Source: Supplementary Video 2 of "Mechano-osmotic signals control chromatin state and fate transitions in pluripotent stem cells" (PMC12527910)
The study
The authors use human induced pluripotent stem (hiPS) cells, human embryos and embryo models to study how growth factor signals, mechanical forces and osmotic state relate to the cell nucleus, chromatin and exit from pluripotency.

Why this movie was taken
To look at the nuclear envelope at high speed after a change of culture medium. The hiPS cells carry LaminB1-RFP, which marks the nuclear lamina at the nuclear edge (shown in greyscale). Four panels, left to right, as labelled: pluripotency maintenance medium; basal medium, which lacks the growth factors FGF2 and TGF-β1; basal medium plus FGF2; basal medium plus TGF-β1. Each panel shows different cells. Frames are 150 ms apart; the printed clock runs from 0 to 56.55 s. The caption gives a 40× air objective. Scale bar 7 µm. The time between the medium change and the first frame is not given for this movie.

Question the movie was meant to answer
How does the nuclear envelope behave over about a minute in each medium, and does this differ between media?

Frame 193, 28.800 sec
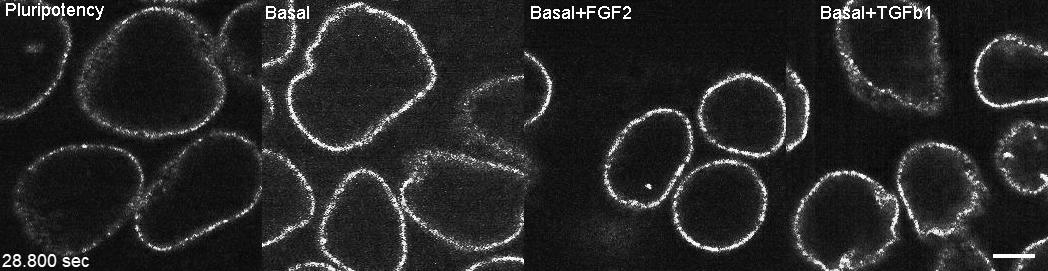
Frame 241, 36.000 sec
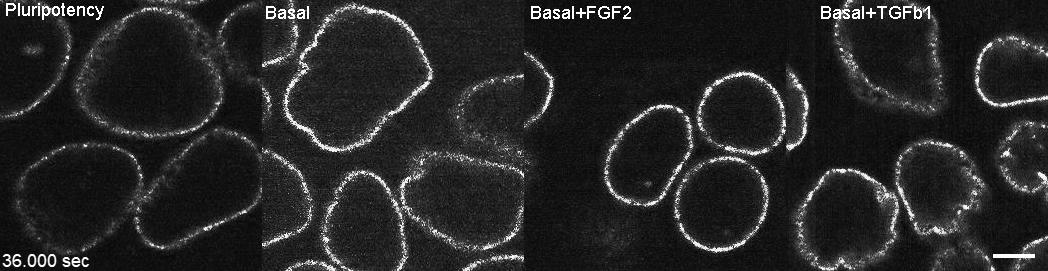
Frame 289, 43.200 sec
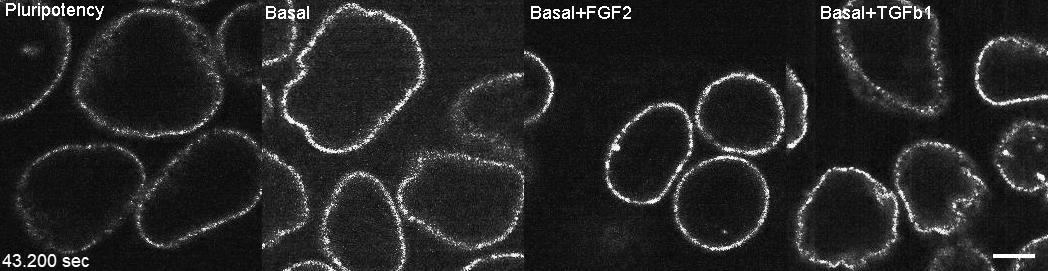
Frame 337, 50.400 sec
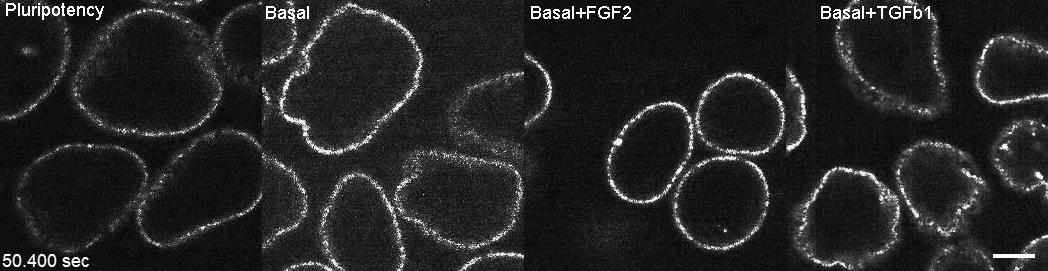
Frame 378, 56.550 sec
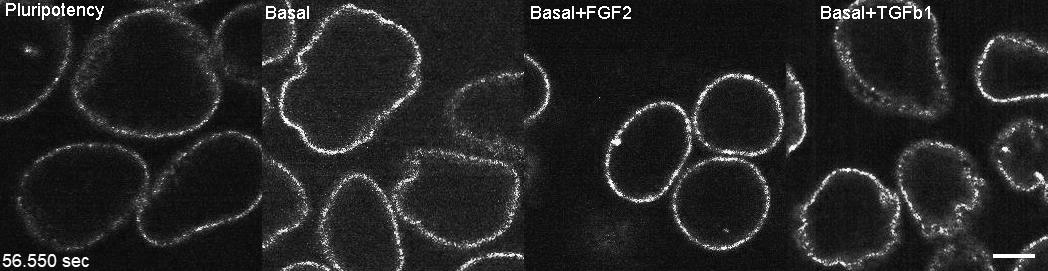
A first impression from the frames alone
Folds on one nucleus seem to trade depth, as if sharing a limited budget of slack lamina. Seen in frames: the notch is a deep rounded bay near 24-26 s, then becomes shallow and wavy near 30-34 s, when the flank dent is pronounced. Later the kink is clear at 43.2 s while the flank is shallow. Near 45 s the kink nearly flattens and the flank is concave. After 50.4 s the kink falls to about half while the flank dent deepens and a shoulder dent appears. Earlier notes read this as folds moving independently out of step. Inference: a shell of nearly fixed area enclosing nearly fixed volume over seconds would couple distant folds, so opening one would feed another without a local force at each site. Counter-evidence is that kink and flank are both deep near 48.5 s, which may mean total slack was growing as the section shrank. If real, fold positions could report local weakness while fold timing reports a global constraint.

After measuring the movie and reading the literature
Nuclear folds do not clearly share slack
On one human stem-cell nucleus several dents deepen and flatten at different moments, but the apparent trade between them rests mainly on one exchange, and the total amount of folding in the imaged slice grows instead of staying fixed.

What could not be tested comes first: one optical plane gives neither total lamina area nor volume, and nothing in this movie marks forces on the folds. The test concerns coupling within the imaged section, in three nuclei.

A nucleus with more envelope than its volume needs must store the surplus in folds. If surplus and volume were fixed over seconds, one fold could open only if another deepened. The first reader thought one basal-medium nucleus showed this.

The fold movements are real. I traced the outline in every frame. The notch reaches 1.9 µm at 26 s, drops to about 0.7 µm at 30.6 s, then deepens again. The flank dent peaks near 0.9 µm at 31-34 s. The kink appears at about 35 s, flattens near 45 s, reaches 1.33 µm at 50 s and halves. These moves far exceed the 0.044 µm jitter of a round FGF2 nucleus.

The trade is not robust. Notch and flank depths are anticorrelated overall (r about -0.35 to -0.4, one tracker), but mostly through one exchange at 22-34 s. Without it r is -0.13 or weaker at all but the fastest filter, where it is -0.32. A second tracker finds nothing significant. The flank was already moving inward while the notch deepened, and went on while the notch opened. The notch sector gained more than twice the area the flank lost.

Nor is the slack in this plane fixed. Summed fold depth doubles in both trackers, while section area falls 4.7% and perimeter hardly changes. Flattening, volume loss and a changing plane cannot be told apart here.

A five-fold variance test over the whole movie finds no compensation in 0 of 3 nuclei, that is none of the one basal and two crumpled TGF-β1 nuclei. It would detect a half-strength budget 93-99% of the time but a quarter-strength one only 36-59%. Some results lean the other way: one late window in one tracker (0.47, p 0.012-0.020), a slightly negative mean correlation among six basal sites, and negative distant pairs in one TGF-β1 nucleus. The only two-fold nucleus in Video 4 proved too weak a test.

Imaging adds doubt. The contour rounds off the tight early notch, and the flank lamina broadens as its dent deepens, as a tilting fold would.

The paper attributes fluctuations to active cytoskeletal deformation with a chromatin contribution, and shows cavities and blebs denting nuclei; I found no test of coupling between folds. Constant-area nuclear shaping is established and transient local inward folds are described. The simplest account is largely independent folds with growing slack in the section; their local cause is inferred.

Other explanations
1. Weak budget, or a 3D budget with most slack out of plane (about 20%). For: perimeter CV is only 0.38% while area falls, one strong exchange, and the negative values listed above. Against: slack in the section doubles and the exchange does not recur robustly. One plane cannot exclude this.
2. Focus or tilt change, or folds sliding in z, as the main cause of the exchange (about 10%). For: the notch lamina blurs at frames 202-215; flank lamina width rises from 2.46 to 3.29 px and follows flank depth at r 0.61, kink 0.43. Against: the reference sectors do not broaden, and whole-nucleus width tracks depth only weakly (-0.23 to 0.32).
3. Tracker error at tight clefts (about 5% as main cause, but a contributor). Before frame 150 the notch is a tight cleft that the contour rounds off, so the opening step is exaggerated, and the correlation depends on tracker setting.
4. Whole-nucleus drift (about 5%). The centroid moves left by about 16 px. Hull depth does not change with translation, but drift may contribute to the flank's inward motion in the lab frame.

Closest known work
Nearest: PMC10308086 (opened passages), nuclear shape from constant volume and constant lamina area with the excess held in folds. Same mechanism as proposed; differs in being static shape prediction with no fold-to-fold timing.
PMC12910434 (opened passages): area and volume unchanged between wrinkled and smooth endothelial nuclei. Same constraint, population comparison rather than seconds-scale dynamics.
PMC10338514 (opened passages): transient local inward envelope fluctuations, increased by calyculin A and linked to local chromatin density. Nearest in dynamics; no coupling between distant folds in the passages read.
PMC9376816 (search snippet only): local deep invaginations round obstacles with overall shape kept.
PMC13751303 (search snippet only): microtubule-driven transient shape fluctuations.
Left as new: only the seconds-scale exchange between distant folds, which is the part my tests did not support.

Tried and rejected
- Five high-pass widths, two tracker settings, area removed by regression, lags up to 6 s and leave-one-event-out. Increments over 3 s: notch-flank r -0.03 and -0.07, notch-kink 0.27 and 0.39, flank-kink -0.30 and -0.39 (n=18). After 33.6 s the notch-flank increments are -0.46 in one tracker and +0.21 in the other (n=15).
- Sliding 9 s windows of notch-flank correlation range from -0.69 to +0.37 (tracker 1) and -0.72 to +0.28 (tracker 2), so the sign is not stable, though more are negative than positive.
- The three FGF2 nuclei have one fold or none; the pluripotency nucleus has two weak sites, one on a blurred edge. The second pluripotency track took in a neighbour's edge and was discarded.
- Video 4: the Calyculin A nucleus (r 0.02 to 0.19) was withdrawn as evidence because power is only 0.21-0.55 even for a full budget. The other five tracked nuclei have fewer than two folds.
- Many windows and filters were tried, so single p values near 0.01 should not be taken at face value.

